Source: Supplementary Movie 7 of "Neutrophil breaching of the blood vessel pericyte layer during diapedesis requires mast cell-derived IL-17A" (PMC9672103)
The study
The authors use confocal intravital microscopy of the cremaster muscle in anaesthetised mice to follow neutrophils at the walls of inflamed post-capillary venules, which include endothelial cells (EC) and pericytes, and ask whether nearby mast cells matter.

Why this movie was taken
It shows a venule in a mast cell-deficient mouse (Mcpt5-Cre+-RDTA; LysM-EGFP-ki; α-SMA-RFPcherry-Tg) after local TNF (300 ng; label: 2 hours). Neutrophils are GFP-bright (green); pericytes and smooth muscle cells carry RFP (magenta); EC junctions are labelled with anti-CD31 (dark blue). Anti-CD117 (light blue/cyan) would mark mast cells, which this genotype lacks. Tissue macrophages can be dimly GFP-positive and take up the injected antibodies; the authors excluded them from analysis. The movie opens with an overview (scale bar 20 µm) and ends on a close-up of a green cell (5 µm), with luminal and interstitial views. The last clock reads 01:25; its units are not stated. Frame interval not given.

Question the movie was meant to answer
How does a neutrophil move at the venule wall when mast cells are absent, and what path does it take over time?

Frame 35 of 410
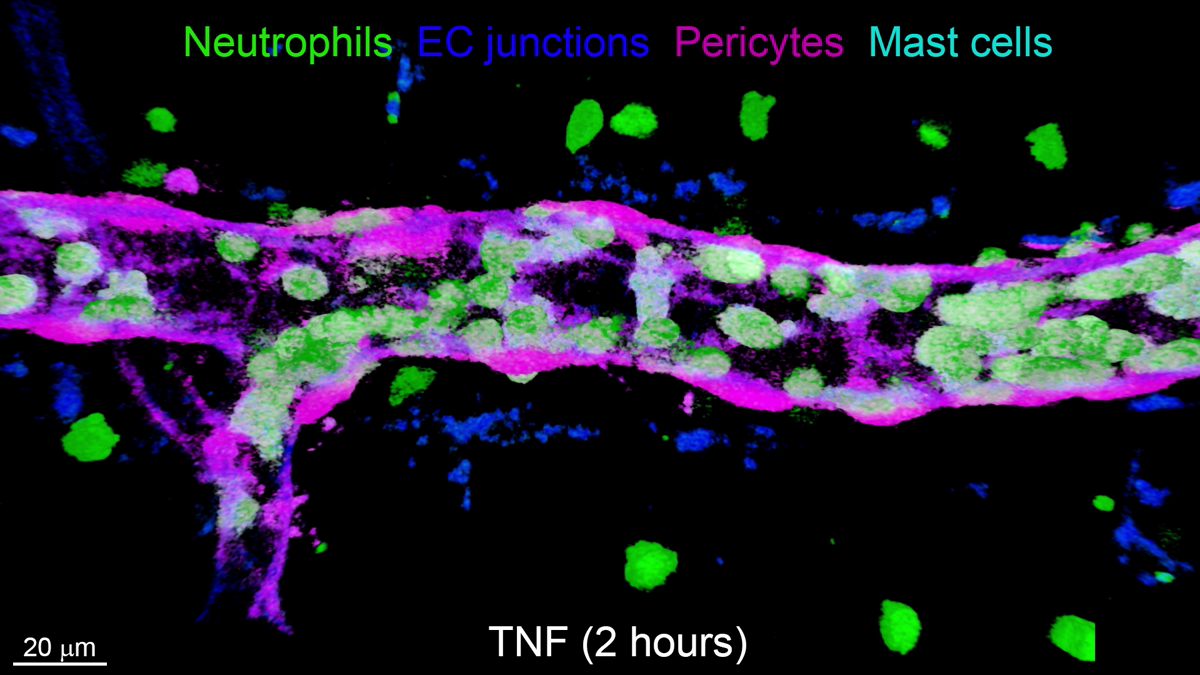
This is a post-capillary venule, the vessel type where neutrophils normally leave the blood. Anti-CD31 marks junctions between its endothelial cells, and α-SMA-RFP marks the pericytes wrapped around them. In other work, TNF makes endothelium display selectins, ICAM-1 and chemokines, so neutrophils roll, arrest, crawl and squeeze through junctions. They then crawl beneath the endothelium until they find a gap between pericytes. Perivascular mast cells could supply signals for any of these steps; this genotype lacks them, so the movie tests which steps still work and where a neutrophil's route might falter.

Two hours after TNF, the venule is clearly inflamed: rounded and elongated GFP-bright neutrophils crowd its wall, packed most densely at one end and around the side-branch junction. Recruitment to the vessel therefore does not require mast cells. The GFP-positive cells scattered in the surrounding tissue are probably mostly resident macrophages, because in another of the authors' recordings of what appears to be this same venule they hold their places for nearly two hours; they are poor evidence that neutrophils have got out. The patchy antibody signal outside the vessel probably also reflects macrophage uptake rather than endothelium or mast cells. Because the wall is overlaid on the neutrophils, this view cannot separate cells in the lumen from those between endothelium and pericytes, nor show which way any cell is moving.

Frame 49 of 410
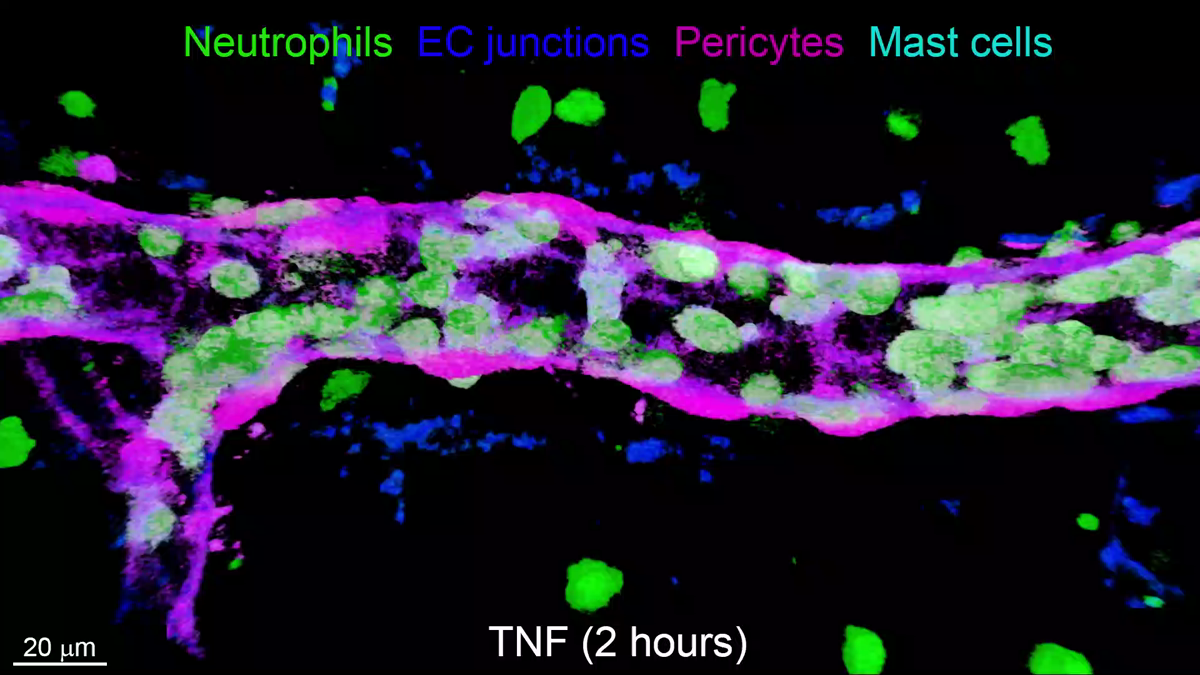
The neutrophils, vessel wall and tissue cells show no biological change here. Every neutrophil keeps its shape and its neighbours: the chain lining the side-branch mouth, the rounded cells in the main venule and the crowded group at the far end all stay in place relative to the pericytes and the CD31-labelled wall. The whole scene shifts and enlarges together, including the GFP-positive cells out in the tissue, so this is a zoom of the view and not crawling, flow or vessel widening.

The stillness should not be read as firm arrest. At TNF-stimulated venules in other work, adherent neutrophils change shape within minutes, so cells this unchanged probably belong to a single time point, with the clock not yet running. Whether neutrophils without mast cells crawl normally, stall or turn back after entering the wall therefore remains open.

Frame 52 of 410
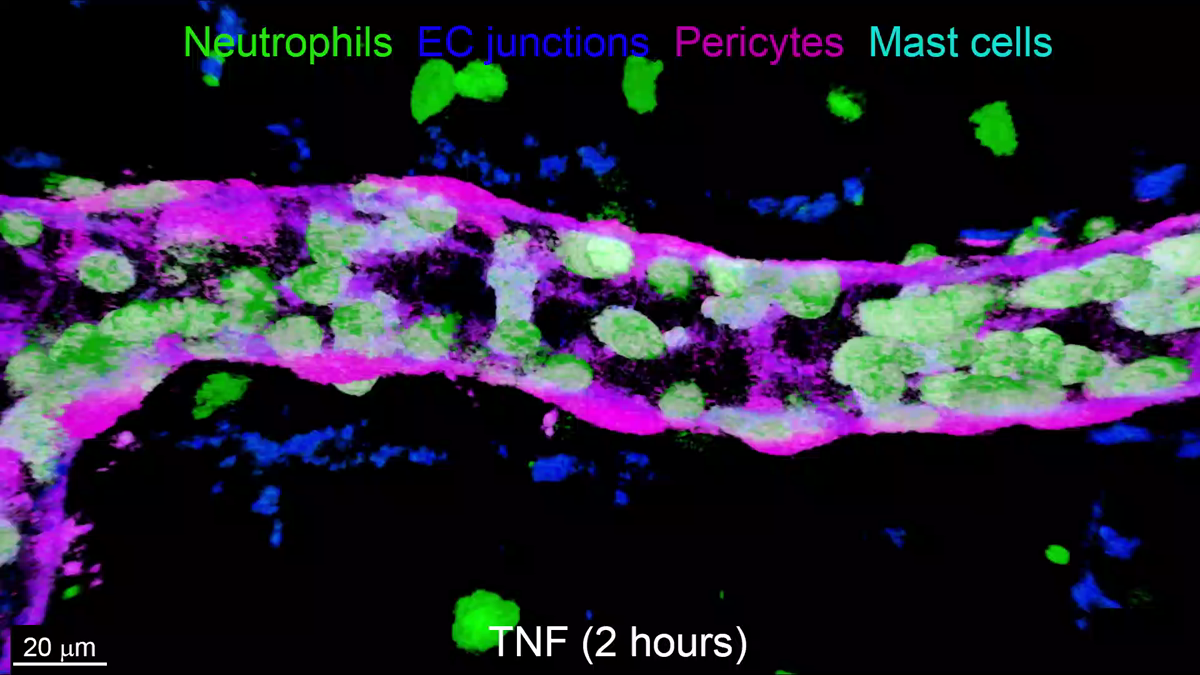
The neutrophils and the venule wall still show no biological change. The chain at the side-branch mouth, the rounded cells in the main venule and the packed group at the far end keep their shapes and their places against the pericytes, so there is no sign yet of crawling, detachment or crossing.

Spacing between the GFP-positive tissue cells does change slightly, and unevenly, but together with the closer view. This is probably parallax between cells at different depths and not migration. The two tissue cells that now seem to touch may simply overlap along the line of sight, so contact between them cannot be claimed.

No cell-sized CD117-positive body appears beside the enlarged venule, as expected for mast cell depletion. The wall remains loaded with neutrophils, but their behaviour once adherent is still untested here.

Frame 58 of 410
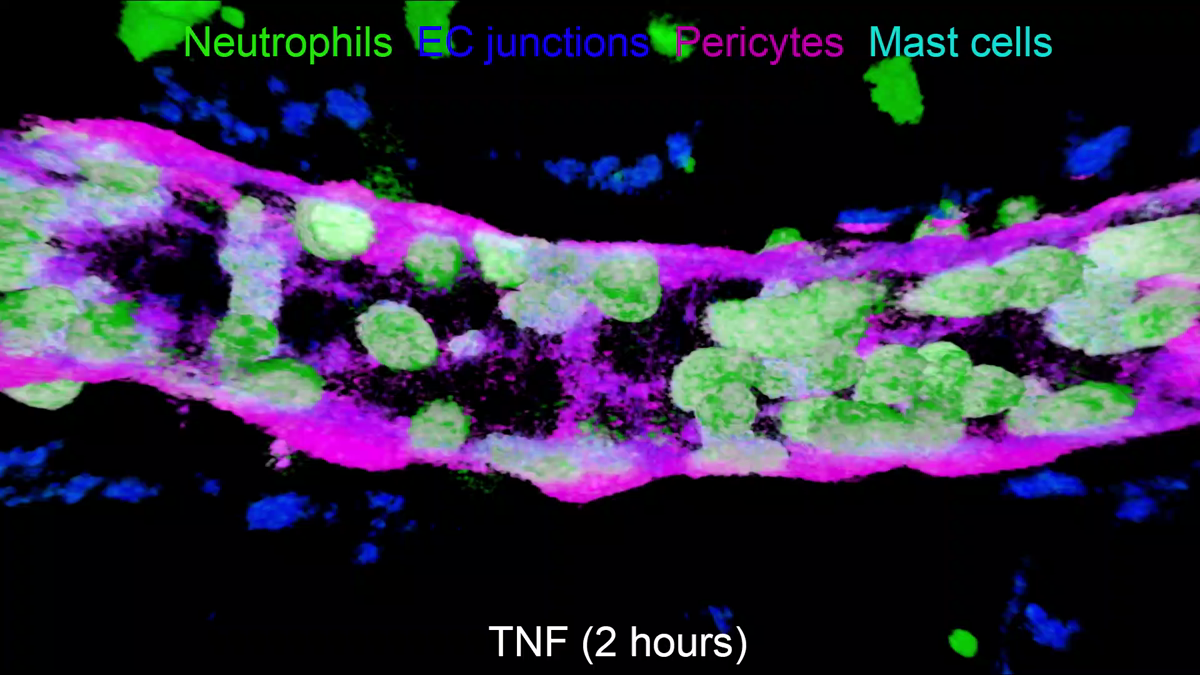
The neutrophils and the venule wall still show no biological change. The oval cell in mid-venule, the rounded cells along the pericyte edge and the packed group beyond them keep their shapes and neighbours as the view closes in, leaving the side branch behind. The apparent widening of the venule is magnification, not dilation.

The closer view does show GFP-positive bodies bulging past the outer pericyte edge, mostly near the packed group. They could be neutrophils emerging through gaps between pericytes, cells already outside and resting on the wall, or perivascular macrophages. A static view cannot tell these apart, or show whether a cell is leaving or returning.

Most neutrophils here are round or oval, with no clear leading edge and tail, but a single time point cannot show whether they are failing to crawl.

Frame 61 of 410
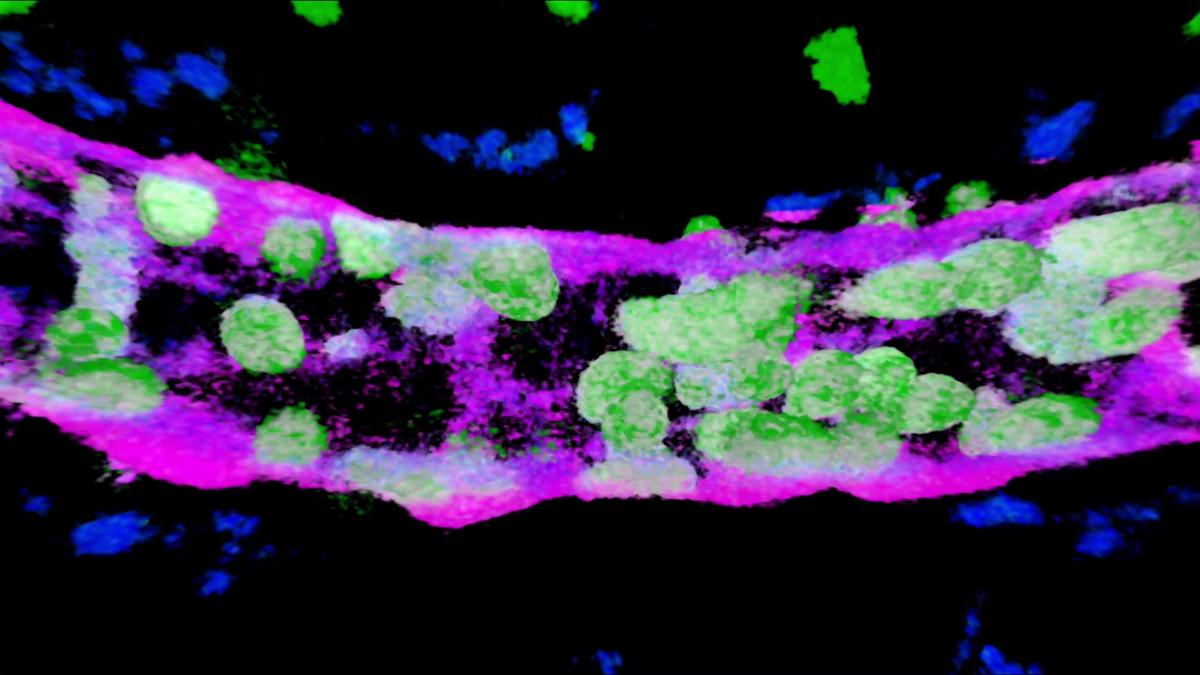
The neutrophils and venule wall still show no biological change. The oval cell in mid-venule, its rounded neighbours and the packed group keep their shapes, contacts and positions against the pericytes while the view closes in further, so there is no crawling, crossing or return to report.

The closer view does show that neutrophils within the venule outline differ in how much other label overlies them. Some look mostly GFP-green, while others, including the column spanning the vessel, carry a pale, bluish signal. The wall lying over them may cause this, or anti-CD31 bound to the neutrophils themselves, which also express CD31 in other work. The pale signal follows GFP-positive bodies, so it is weak evidence for residual mast cells, and it cannot by itself show whether a neutrophil lies in the lumen or beneath the endothelium.

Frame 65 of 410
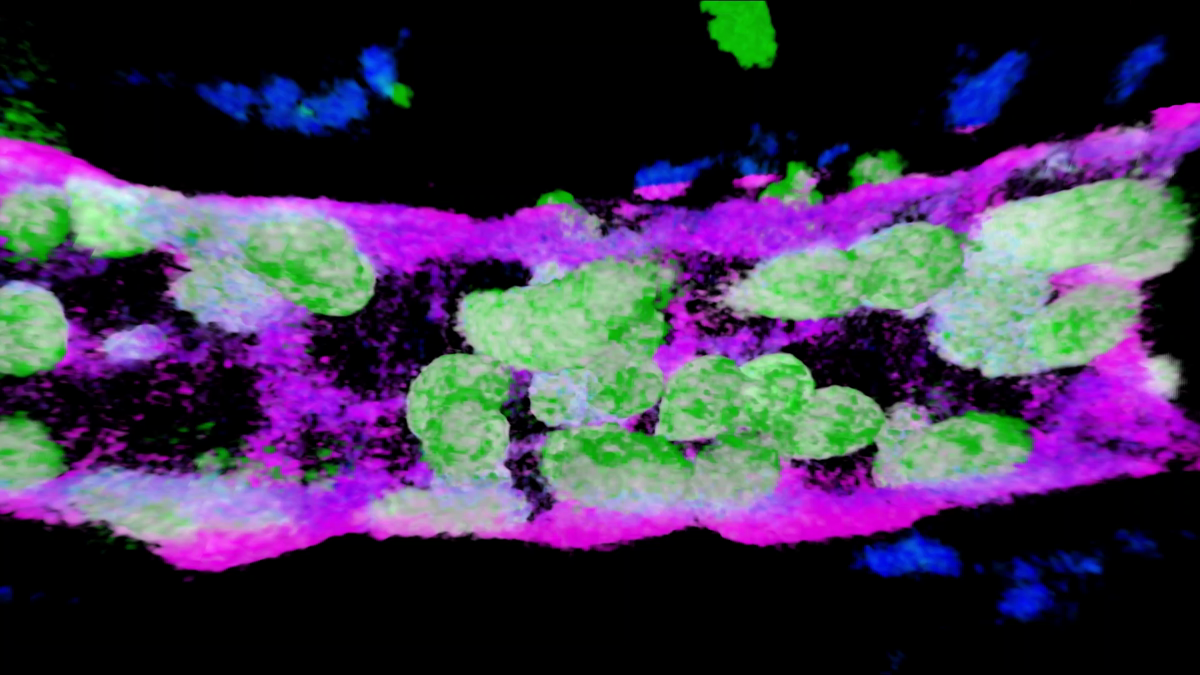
The neutrophils and venule wall again show no biological change. The packed neutrophils keep their contacts and shapes, and the oval cell and its neighbours only slide out of view as it closes in on the crowded segment. The cells bulging past the pericyte edge also stay put, so none has been seen to emerge or return.

The closer view shows how uneven the adhesion is: neutrophils sit touching in clusters, while nearby stretches of wall are nearly bare. In other work, venules have preferred adhesion and exit sites, and neutrophils attract one another with signals such as LTB4. Either could have built these clusters without mast cells, but the frames cannot show which. The pericyte label is dense along the vessel's edges and patchy across its face. The patches may include gaps neutrophils could use, but the edges probably look solid because the wall is seen edge-on there, so gap size cannot be judged.

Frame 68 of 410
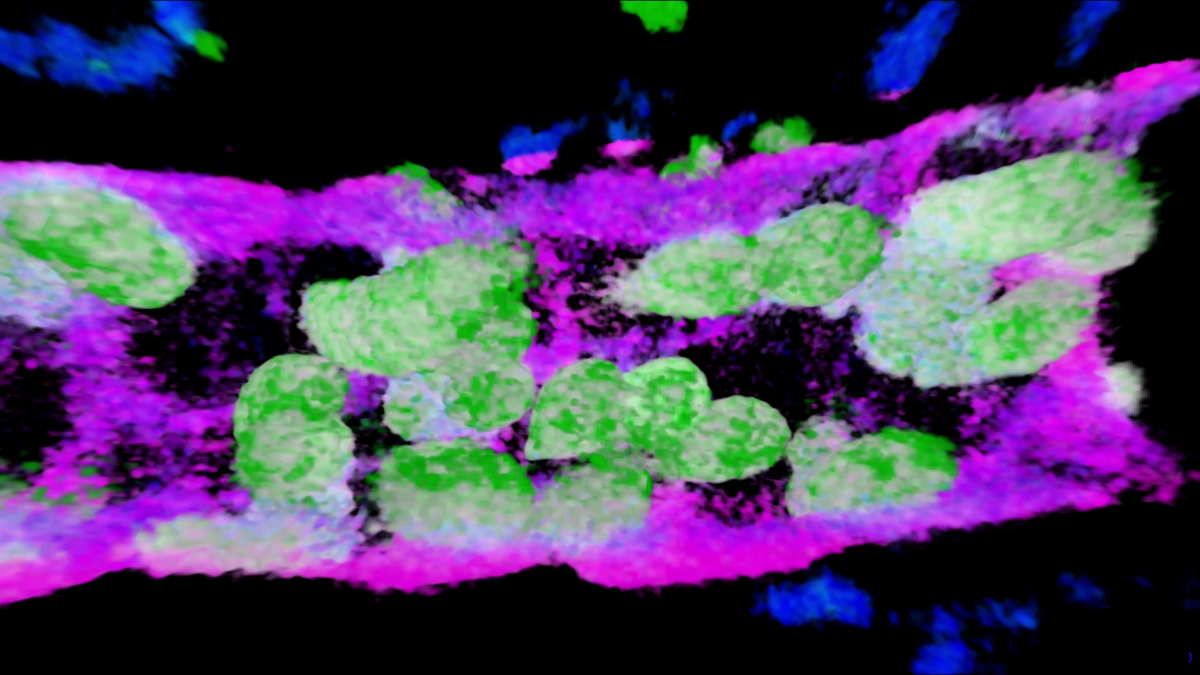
The neutrophils and venule wall show no biological change. The bent cell near one pericyte edge, the large cell opposite it and the touching row between them keep their outlines and contacts as the view closes in. The bodies outside the wall also stay put, so crawling, crossing and return all remain unseen.

The closer view does separate two neutrophil shapes. Most are plump with crisp borders, while at least one lies flattened along the pericyte edge, its GFP blended with wall label. In other work, neutrophils beneath the endothelium are squeezed thin between it and the pericytes, so this cell could be in that layer. A luminal neutrophil spread on the wall and viewed edge-on would look similar, so its layer is only a guess. If it is subendothelial, some cells can cross the endothelium without mast cells, but whether they continue outward or go back needs the time course.

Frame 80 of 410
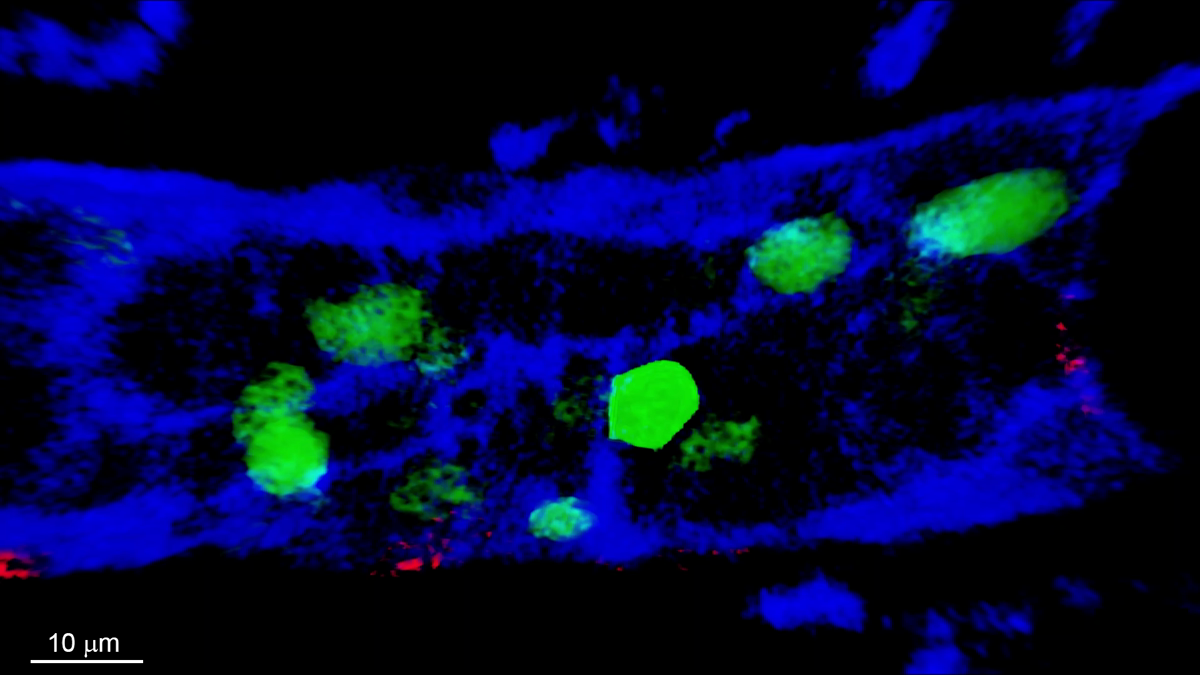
The neutrophils have not left and the pericytes have not detached; the venule is still at one time point. Pericyte RFP and most neutrophil GFP are turned down in the display while the cells hold their places, so no migration or loss of wall cover has occurred.

One neutrophil from the touching row stays bright, presumably the cell to be followed. It is about 8 µm across and plump, without a clear leading edge, and its flat side is where it met its now-faded neighbour. The exposed CD31 network shows this cell beside a place where junction strands meet. In other work, neutrophils often cross the endothelium where several cells meet, so it may be near an exit site, but its layer is still unknown.

Much of the pale tint I noted on neutrophils disappears with the pericyte signal, so it was mainly overlay; the remaining bluish patches could be CD31 overlap or antibody on the cells, and do not indicate mast cells.

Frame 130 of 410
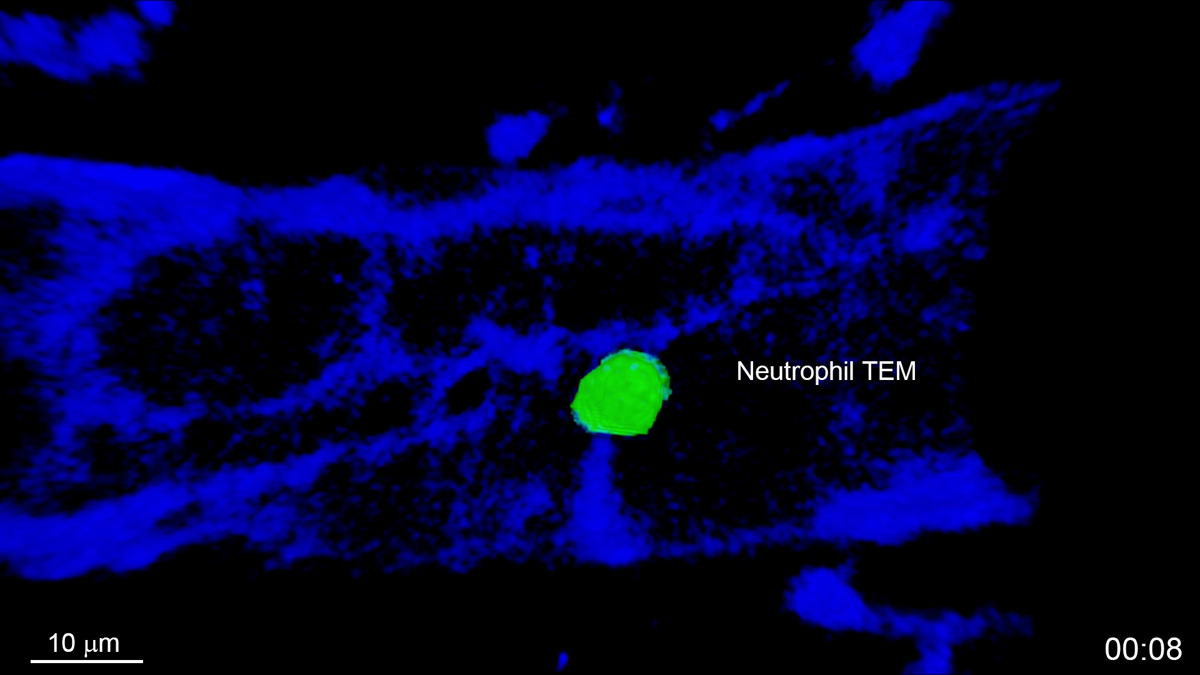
The neutrophil is now probably crossing the endothelium. It holds beside the CD31 junction through 00:04, losing its flat side and rounding up with almost no CD31 over it, so it starts on the viewer's side of the endothelium, presumably the lumen. By 00:05 it has pushed a small, CD31-overlaid bulge toward the neighbouring junction strand. At 00:06 its outline nearly doubles in area for one time point and has a straight-cut edge; part of a neighbour was probably caught in the isolated signal, so this is not growth. At 00:07 the overlaid bulge is larger, with a side nub, and spans the place where the strands meet. By 00:08 most of it has been withdrawn, leaving a tinted rim on a compact cell about 2 µm further onto the junction. The authors label this TEM (transendothelial migration).

In other work, actin drives a protrusion through parted junctions and myosin contraction brings the cell body after it, usually within minutes. The clock fits that pace: it matches hours and minutes, with a new volume about every 74 seconds. The bulge that comes and goes looks like probing through the junction, its overlaid part probably already beneath the endothelium.

If so, junctional entry does not require mast cells. The other neutrophils and pericytes are hidden from display, so gaps between pericytes cannot be assessed.

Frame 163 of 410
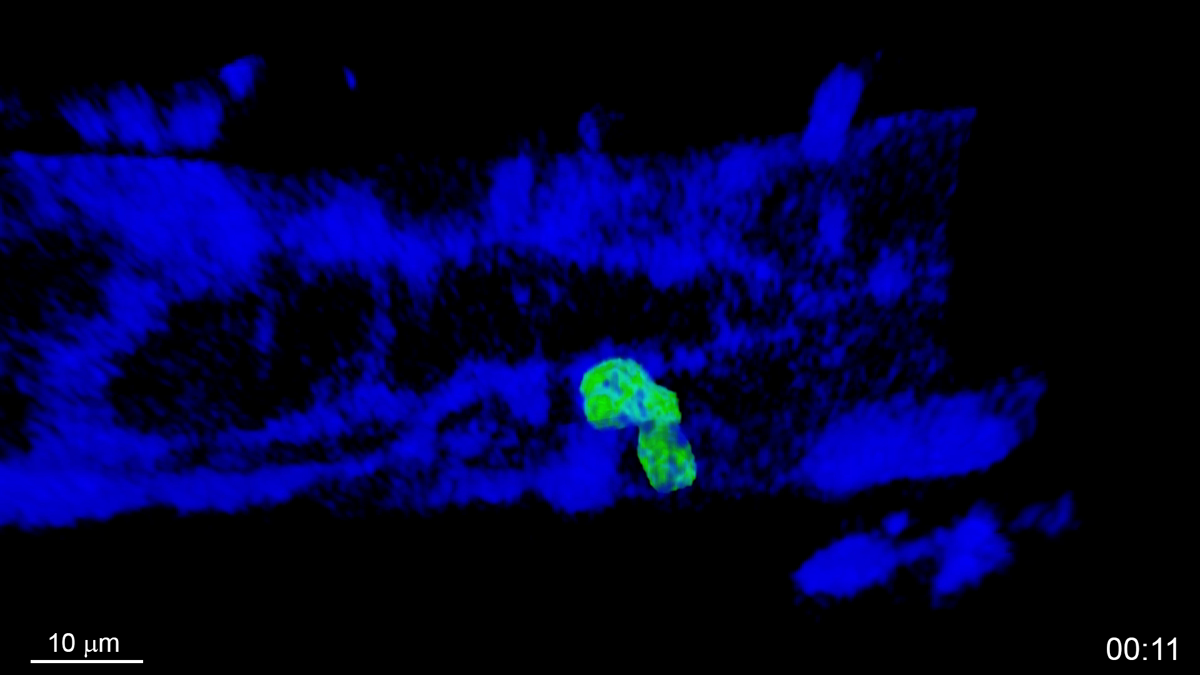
The neutrophil is now moving through the endothelial layer in earnest, so its compact shape at 00:08 was a pause and not the end of crossing. By 00:09 a lobe overlaid with CD31 has pushed out beside the junction. By 00:10 this has become an arm reaching past the junction strand, while the original clean GFP-bright lobe shrinks. At 00:11 only a small clean knob of it is left on the rear: the cell is a bent dumbbell about 14 µm from end to end, with a rounded, CD31-tinted rear at the junction, a narrower neck and a front that is also lightly mottled with CD31.

The share of the cell free of CD31 overlay falls from about nine-tenths at 00:08 to under half by 00:10. Loss on one side with growth on the other fits contents being drawn through a tight pore, probably by actin at the front and myosin squeezing behind. If the cell began in the lumen, its tinted parts now lie beneath the endothelium and the last clean knob is still to come through. Lateral crawling around the junction could look similar. As the view tilts at 00:11, more CD31 signal falls over the front, so part of the tint depends on viewing angle.

